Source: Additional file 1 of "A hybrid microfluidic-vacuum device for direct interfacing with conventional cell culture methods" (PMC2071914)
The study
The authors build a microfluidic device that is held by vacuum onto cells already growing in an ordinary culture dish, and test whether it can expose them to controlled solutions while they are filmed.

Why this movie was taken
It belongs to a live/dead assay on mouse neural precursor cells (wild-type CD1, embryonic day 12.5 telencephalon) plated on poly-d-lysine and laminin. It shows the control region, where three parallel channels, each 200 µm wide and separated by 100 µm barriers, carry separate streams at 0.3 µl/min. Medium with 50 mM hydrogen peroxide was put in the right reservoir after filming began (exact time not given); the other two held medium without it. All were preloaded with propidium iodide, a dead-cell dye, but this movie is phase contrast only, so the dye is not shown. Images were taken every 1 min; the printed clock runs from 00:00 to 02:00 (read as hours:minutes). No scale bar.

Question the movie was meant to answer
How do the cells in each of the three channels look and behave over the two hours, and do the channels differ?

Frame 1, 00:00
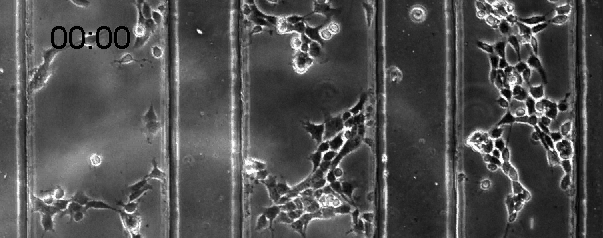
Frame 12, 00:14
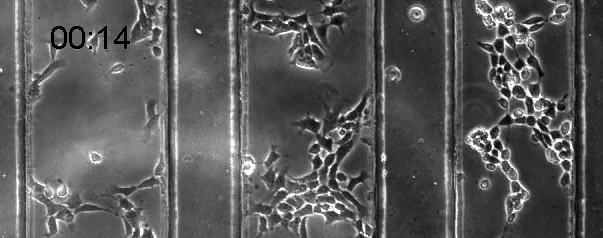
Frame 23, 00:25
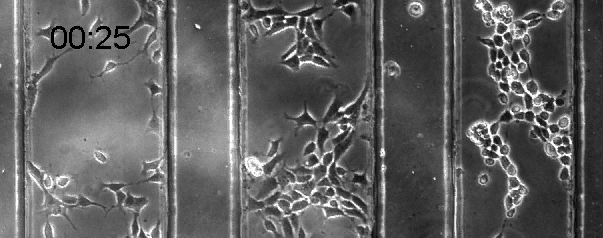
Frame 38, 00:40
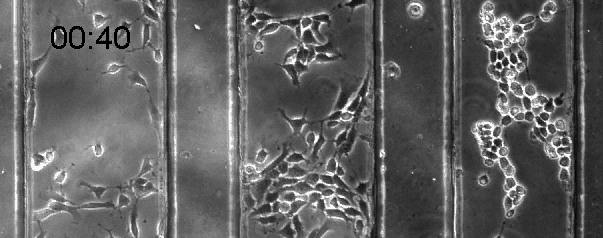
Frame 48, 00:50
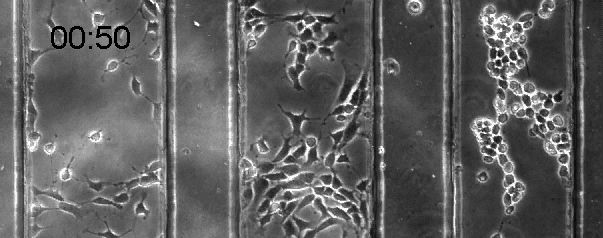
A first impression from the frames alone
Synchronous flattening in the middle channel coincides with missing time points, a possible trace of the peroxide intervention. The clock steps 00:03 to 00:08 between frames 4 and 7 and reaches 00:12 at frame 10, so three frames cover five minutes and the next three cover four. In the same window, several bright, rounded middle-channel precursors flatten almost together. The missing frames suggest that someone paused imaging, perhaps to load peroxide, and a change of flow or fluid level could trigger spreading in the untreated channel. If so, the unknown loading time falls near 00:03–00:12 and part of the early behaviour is mechanical. Frames show the skipped times and the flattening; the intervention is inference.

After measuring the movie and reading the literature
Newly divided cells flattening beside a clock gap
Five groups of bright round cells in an untreated channel flatten within about twelve minutes; the clearest, apparently a newly divided pair, was mostly flat before the camera skipped, so the skip is not needed to explain it, while the cause for the other four was not tested.

What cannot be tested comes first: there is no loading record, no sham addition, no image at 00:05-00:06 and no second experiment. The movie can show when cells flatten, not why.

The missing time points are real. The clock jumps from 00:04 to 00:07 and 00:10 to 00:12, again from 00:57 to 01:00, and prints 01:46 twice. The three companion movies share these irregularities, so they belong to the whole acquisition.

The flattening is real as well. By eye, 5 of 6 bright rounded sites in the middle channel are flatter or dimmer by 00:12, against 2 of 5 in the left channel and none of about 8 in the gradient region. All three sites with usable traces begin to change before the gap. The striking pair is 68% done by then; the other two are only 21% and 33% done, and one of them changes fastest across the gap. "Together" is therefore loosely true, and the pair alone carries a strong argument against a trigger inside the gap. For the channel as a whole, the change across the gap is ordinary for the first half hour (76th percentile).

The pair has a simple explanation. Dividing cells round up, split and flatten again within minutes. In Figure 2B, labelled 0 hr, one bright round cell sits where frame 1 shows the pair; by inference it is their mother. Two divisions seen directly, one in the left channel at 00:02-00:03 and one in the middle channel at 01:23-01:24, end the same way, the second far from any gap. The authors say control cells divide well, and re-spreading on this time scale is known from other cells (PMC7614879). For the other four flattening sites no division was seen; they may simply be spreading.

Could someone have handled the device then? Possibly. Background brightness falls until 00:07 and then rises in both phase movies, and the gradient field changes more than usual across the gap. That allows a disturbance without identifying one. The peroxide arrival time also stays open: right-channel cells already change about five times less than middle-channel cells before the gap, and dead-cell dye is present there at 00:00 but not in the 0 hr panel, which points to an earlier start; but the gradient strips keep slowing until about 00:13, which fits arrival near the gap.

The residue is a caution: the clock's 00:00 is apparently not the figure's 0 hr. That loading the peroxide mechanically made untreated cells spread is not supported, though not strictly excluded.

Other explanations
1. Flow or fluid-level disturbance at peroxide loading triggers spreading (the reader's). FOR: missing minutes; background brightness reverses at the gap in both phase fields; S3 focus variance steps 1094 to 1195; S3 image change at the gap is at the 91st-98th percentile of the whole movie in 4 of 5 strips (84-96th within the first 30 min); 1 of 3 traced cells falls fastest across it. AGAINST: 3 of 3 traced sites start before the gap; 3 of 5 left-channel and about 8 of 8 S3 round sites do not flatten; nothing at the second gap. About 10%.
2. Imaging paused for some handling, without causing the spreading. Background reversal fits. S3 change is confounded by decline of motion over the same minutes. About 40%; a camera/software skip or frames removed in editing are equally open.
3. Peroxide first reached the cells at 00:04-00:12. FOR: S3 strips near the peroxide slow over 00:00-00:13 (4-min change q4 100 to 36, q5 74 to 31, q3 31-48 to 15-20); right-channel change also falls 52 to 24. AGAINST: right-channel change is about 5x below the middle at 00:00-00:04 (52 v 262), and PI-positive spots are in the right channel in S2 frame 1 but not in Fig 2C '0 hr'. Cell packing or prior damage could also give both. About 25%.
4. Focus or illumination artefact mimicking flattening: outlines change and nearby round cells stay bright in the same frames. Under 3%.

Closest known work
PMC7614879 (Ganguli 2023, passages opened): nearest known paper. Time-lapse measurement of post-mitotic re-spreading in MCF10A, scored 10 min after anaphase. Same process and time scale; different cell type and question.
PMC2071914 (source, opened): reports division in control channels; not the gaps or this flattening.
PMC6310885 (abstract only): spreading has a fast 5-20 min phase, in fibroblasts and cancer cells newly placed on a substrate.
PMC10165398 (abstract only): cells round up and re-spread as they divide.
Searches on flow-induced spreading of neural stem cells and perfusion disturbance returned nothing matching. Left as new: only bookkeeping, that clock gaps exist and 00:00 is not the figure's '0 hr'.

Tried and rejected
PI background as a loading marker: right channel changes smoothly (1.035 to 1.029), no step. Drift or focus jump in the main movie at the gap: none. Bright-area step in the middle channel: near ordinary per-minute scatter. Halo metric on the lower cluster and the 01:23 division: contaminated by neighbours (the latter falls only from about 131 to 91-103), so images were used. Script-based figure-to-frame matching: figure file unavailable, done by eye.

